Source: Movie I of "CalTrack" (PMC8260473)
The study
The authors write MatLab software that finds cardiomyocytes in fluorescence image stacks, extracts a calcium trace from each cell and measures its parameters. They use it on adult guinea pig cardiomyocytes and on human cardiomyocytes derived from induced pluripotent stem cells (iPSC-CMs), with or without drugs or cardiomyopathy variants.

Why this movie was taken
No caption is available. It appears to be an example of raw input: one cell, probably an iPSC-CM, at high magnification (the paper uses ×100 for single iPSC-CMs). It is a single greyscale panel in which brightness reports a fluorescent calcium indicator, brighter when calcium is higher. The exact indicator, genotype and any treatment are not stated for this file. The paper's iPSC-CMs were electrically paced at 1 Hz, and wild-type ones were filmed at 50 frames per second, but it is unsure whether either applies here. 50 frames; no clock or scale bar.

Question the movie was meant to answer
How does the calcium signal in a single cardiomyocyte change over time, and can the cell be separated from its background for measurement?

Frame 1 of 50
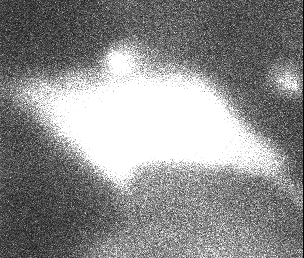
A single cardiomyocyte fills the field, loaded with or expressing a calcium indicator. Its broad body tapers into thin extensions at both ends, with a short point along one side. That irregular outline fits an iPSC-derived cell, since adult ventricular myocytes are usually brick-shaped rods.

In cardiomyocytes generally, an action potential opens L-type calcium channels, and the entering calcium triggers ryanodine receptors to release far more from the sarcoplasmic reticulum. Calcium then binds troponin C and permits contraction. SERCA pumps it back into the store and the sodium-calcium exchanger expels the rest, so the cell relaxes. iPSC-CMs have few or no T-tubules and lean more on entry across the surface membrane. The movie should test how high calcium rises and how fast it clears with each beat.

The cell's phase is still unknown. The indicator signal saturates the display through the thick cell body, so this brightness could be resting calcium or part of a transient; the thinner tips and margins, still below saturation, will show changes best. The signal fades gradually at the cell edge, probably out-of-focus light. A small round body beside the upper margin and another bright object farther off may be blebs, debris or other cells, and should not count toward this cell's trace.

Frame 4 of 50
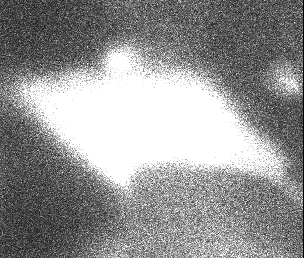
The cell has probably just begun a calcium transient. Its indicator signal stays nearly level over the first three frames, then rises in a single frame step at frame 4: saturation spreads into one tapered end and the lateral point, with a smaller gain along the opposite taper. The separate bright object and the surrounding background barely change, so a shift in illumination is unlikely. The earlier frames therefore probably show calcium near its resting level, although the tail of a previous transient is possible.

A rise this abrupt fits calcium entry triggering synchronized release from the sarcoplasmic reticulum; slow leak or store loading would be more gradual. If the 50 frames per second of the paper applies, the step took about 20 ms. The thick centre was already saturated, so where release began cannot be told. The cell shows no clear shortening yet, as expected if calcium rises before the myofilaments pull.

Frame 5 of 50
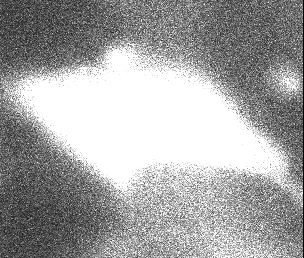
The cell is still on the upstroke of its transient, so calcium release is still outpacing removal by SERCA and the exchanger. Indicator signal that had begun to rise in the tapered ends now saturates most of both, and the margins brighten all round, so calcium is rising throughout the visible cell rather than crossing it as a slow wave. That fits near-synchronous triggering by an action potential, although saturation hides any gradient in the body. The separate object gains no more than the background around it, so it is probably only catching spread light, and a lamp change remains unlikely.

A diffuse zone along the concave side, already brighter than the other surroundings at rest, also brightens. Its gain is largest next to the cell and falls off with distance, and the area beyond the opposite margin gains almost as much, so light spread from this cell explains much of it; an out-of-focus second cell is possible. Background sampled at either place would rise with the beat and shrink the measured transient. The outline widens slightly, probably from brighter edges rather than movement; shortening is still not evident.

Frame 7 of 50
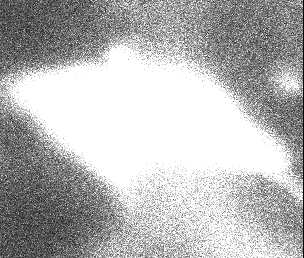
The cell's calcium is still climbing, with release and entry still outpacing removal three frames after the upstroke began. Indicator signal rises through both frames, so the last unsaturated parts of the tapered ends fill in and the margins brighten further; no plateau is visible yet. At 50 frames per second, if that applies, the rise has already lasted about 60 ms. A multi-frame rise fits iPSC-CMs, where sparse T-tubules generally leave deeper release sites to be recruited later by diffusing calcium, though a slow indicator could also stretch it.

The diffuse zone on the concave side brightens strongly too, and a darker wedge separates part of it from the nearby taper. Simple glare should not leave that gap, so a second, out-of-focus cell firing almost together is now more likely. A fainter patch beyond the opposite margin also rises, from glare or another cell. The tips do not retract, but saturation could hide modest shortening.

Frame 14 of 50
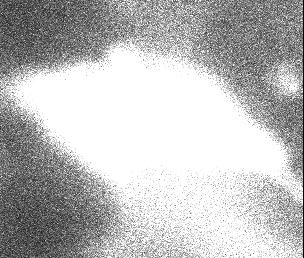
The cell has passed the top of its transient and SERCA and the exchanger now outpace release and entry. Its body stays saturated, so the peak height cannot be read, but its margins and the light it spreads over unsaturated background give the timing: both rise to a maximum at frames 10–11, start down at frame 12 and by frame 14 have lost roughly a fifth of the rise. The tapered end nearer the small round body fades earliest and most.

Shortening could add to this. The round body's outer edge now lies about three pixels, near 1% of the cell's length, closer to the cell's middle than it did at similar brightness on the upstroke. Contraction normally lags calcium, so movement now would be plausible, but earlier calcium decline in that thin end would look similar, and the opposite tip changes less.

The diffuse zone, probably the out-of-focus neighbour, peaks at about frames 11–12 and has dimmed only a little by frame 14. At 50 frames per second, if that applies, this cell peaks about 120 to 140 ms after onset, a slow peak that indicator kinetics could also explain.

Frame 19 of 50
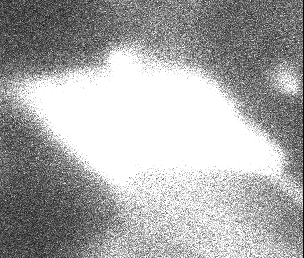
The cell is now about midway through its decay, with SERCA and the exchanger removing calcium faster than release and entry supply it. Over five frames the indicator signal fades steadily at both tapered ends and along most of the margin, and the cell's spread light falls past half of its rise. The tapered end nearer the round body is ahead: it dropped back to its frame 5 brightness by about frame 17, while the other end takes until about now. Because each end is compared with itself, thinness and the display limit do not explain that lead; calcium falling earlier there or a slight inward pull of that end could.

The out-of-focus neighbour dims in every frame too but lags: it is still brighter than at frame 6, whereas the surroundings on the other sides are nearly back to frame 5. Light scattered from this cell should fall with this cell, so the lag strengthens the case for a second cell with its own, slower decay. The lateral point stands out from it again, easing segmentation.

The separate object dims only as its surroundings do, arguing against a lamp change. The cell's narrowing outline is probably mostly falling signal. The fall is slower than the first frames of the upstroke, as expected when pumps must work against gradients that release channels run down.

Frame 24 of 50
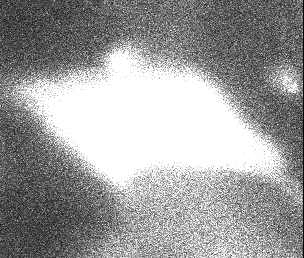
The cell keeps clearing calcium, with SERCA and the exchanger still outpacing any remaining release and entry, and no second release interrupts the fall. Indicator signal drops further at both tapered ends: the one nearer the round body is now saturated only toward its base, and the opposite one has also begun to thin. Both ends fading supports a cell-wide decline, although the saturated body still hides its own time course. The light spread beyond the cell keeps about a quarter of its rise.

The out-of-focus neighbour dims steadily through all five frames and only now returns to its frame 5 brightness, three to four frames after this cell did. Its calcium is probably clearing more slowly, or began to fall later.

The faint outline of the tapered tip stays in place, so the retreat of saturation there is mainly lost signal. The round body's outer edge is again close to where it sat before the beat, which would fit slight re-lengthening but does not prove it. At 50 frames per second, if that applies, about 400 ms have passed since onset, and the transient is still incomplete.

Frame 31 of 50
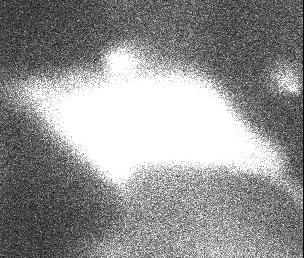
The cell is now in the slower tail of its transient: SERCA and the exchanger still remove more calcium than enters, but net clearance has slackened. Across seven frames the indicator signal retreats only modestly from both tapered ends and the upper margin, and the cell's spread light falls from about a quarter to a tenth of its rise, roughly half the rate of the five frames before. Falling pump flux and calcium coming off buffers such as troponin C probably both contribute, and an indicator that releases calcium slowly would add to it.

The out-of-focus neighbour dims clearly to about frame 27 and then more slowly, so it enters its own tail slightly after this cell. Its fading sharpens this cell's concave edge, while the dimming margin makes the round body stand out as a distinct bulge.

No second release appears. At 50 frames per second, if that applies, about 540 ms have passed since onset, so 1 Hz pacing would not yet have triggered another beat.

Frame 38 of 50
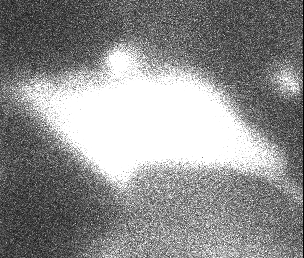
The cell is still clearing calcium slowly toward rest, with SERCA and the exchanger only slightly outpacing entry and leak. Over seven frames the indicator signal slips a little further below saturation at both tapered ends and along the upper and concave margins, with no abrupt step. The light spread beyond the cell is now within about 5% of its starting level relative to the size of the rise. Most of the body remains saturated, so the late decay can be followed only at the edges and in that spread light.

Neither tip shows a local calcium release: along each taper the signal still falls smoothly from the cell body to the tip. The round body also separates more clearly from the margin, but hardly moves, so re-lengthening remains unproven.

The out-of-focus neighbour dims only slightly, and neither cell shows a second release. At 50 frames per second with 1 Hz pacing, if both apply, about 680 ms have passed since onset and the next beat would fall just after the movie ends.

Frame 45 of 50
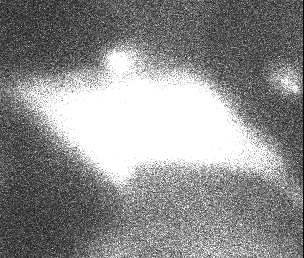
The cell has come back to about its starting level, with calcium removal by SERCA and the exchanger probably almost balancing entry and leak. Over seven frames the indicator signal thins slightly at both tapered ends, by only a little more than the frame-to-frame flicker. From about frame 41 the light spread beyond the cell is indistinguishable from frames 1–3, and both ends are within a few per cent of where they began. The small remaining fall could be the last calcium leaving buffers and the indicator. Slight photobleaching is possible too, but the unchanged background leaves little room for it.

The out-of-focus neighbour is also back at its starting level, and neither cell fires again. At 50 frames per second, if that applies, about 820 ms have passed since onset, so this quiet interval resembles diastole. The return to baseline can be confirmed at the edges; only the saturated body remains unread.

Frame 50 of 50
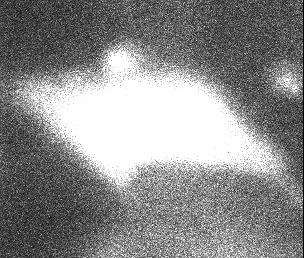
The cell stays at its steady low level to the end of the movie, with calcium removal roughly balancing entry and leak. Over these five frames the indicator signal at most edges changes little more than it flickers between frames. A very slight net loss continues at the end nearer the round body and at the lateral point, which finishes just below its frame 1 level; residual clearance, local movement or slight photobleaching could do this. The out-of-focus neighbour is equally quiet, and neither cell fires again.

The movie therefore holds one complete rise and one decay that is complete as far as the unsaturated edges can show: an upstroke of seven or eight frames, then a far longer fall that slows toward rest. At 50 frames per second, if that applies, about 920 ms have passed since onset, so the absence of a second beat is compatible with 1 Hz pacing but cannot prove it. The cell separates well from its background now, less well near peak, when the neighbour brightens too. Saturation in this display prevents reading amplitude or decay time from the body.

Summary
A cardiomyocyte's beat is driven by a calcium transient. In cardiomyocytes generally, an action potential admits calcium through L-type channels, ryanodine receptors release more from the sarcoplasmic reticulum, and SERCA and the sodium-calcium exchanger then clear it.

This cell, probably iPSC-derived, completes one such cycle. Its indicator signal is low and nearly level in frames 1–3, jumps at frame 4 and rises at both tapered ends and the margins to a peak at frames 10–11. It falls from frame 12, passes half at about frames 18–19, slows after frame 24 and regains its starting level by about frame 41, staying there to frame 50. The sharp rise fits triggered release; the longer, slowing fall fits removal that weakens as calcium nears rest. If filmed at 50 frames per second, the peak comes about 120–140 ms after onset, half the fall takes about 160 ms more, and about nine-tenths is over roughly 420 ms after the peak. These times come from the edges and from light spread over unsaturated background. A probable out-of-focus neighbour fires with the cell but falls later. No second transient appears; a companion movie from the paper shows another cell beating every 50 frames or so, so none would be expected here if rate and pacing match.

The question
The movie answers partly. It clearly shows the order of events: low calcium (frame 1), upstroke (frames 4–7), peak (frames 10–11), decline (frames 14–24, with frame 19 near half), and return to near the starting level (frames 38–50). Amplitude and decay constants cannot be read from the body, because it saturates this display throughout; the original file may retain those values.

The cell can be separated from its background by eye in every frame, easily at rest (frames 1, 38 and 50). Near peak, the probable neighbour and spread light blur its concave edge, and the round body merges with it. Even the darkest background rises by over a third in this display, so no area is free of the beat. A mask drawn at rest and background taken as far as possible from both cells should help.

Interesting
1. The diffuse zone along the concave side starts to rise in the same frame as the cell but regains its frame 5 brightness three to five frames later than the background on the other sides. A darker wedge also partly separates it from the cell. Spread light alone should not lag, so it is probably a second cell, sharing pacing or coupled through gap junctions; moderately sure. Refocus there, then stop pacing or block gap junctions and compare onset times.

2. The signal keeps rising for six or seven frames after the step at frame 4. In unpatterned iPSC-CMs, release spreads inward from the membrane because T-tubules are lacking (PMC10060306), which could delay the peak, but a slow indicator could do the same; low confidence in the cause. Line scans with a faster indicator and a membrane stain would show whether the centre lags the surface.

3. The tapered end nearer the round body dims ahead of the rest, and the round body's edge lies about 1% of the cell's length farther in during early decay than at similar brightness on the upstroke. Slight shortening or earlier calcium decline in that thin end would both do this; low confidence in either. The companion movie's sarcomeres visibly move with each transient, so shortening is plausible. Unsaturated imaging with a sarcomere marker or traction-force microscopy would relate force to calcium.

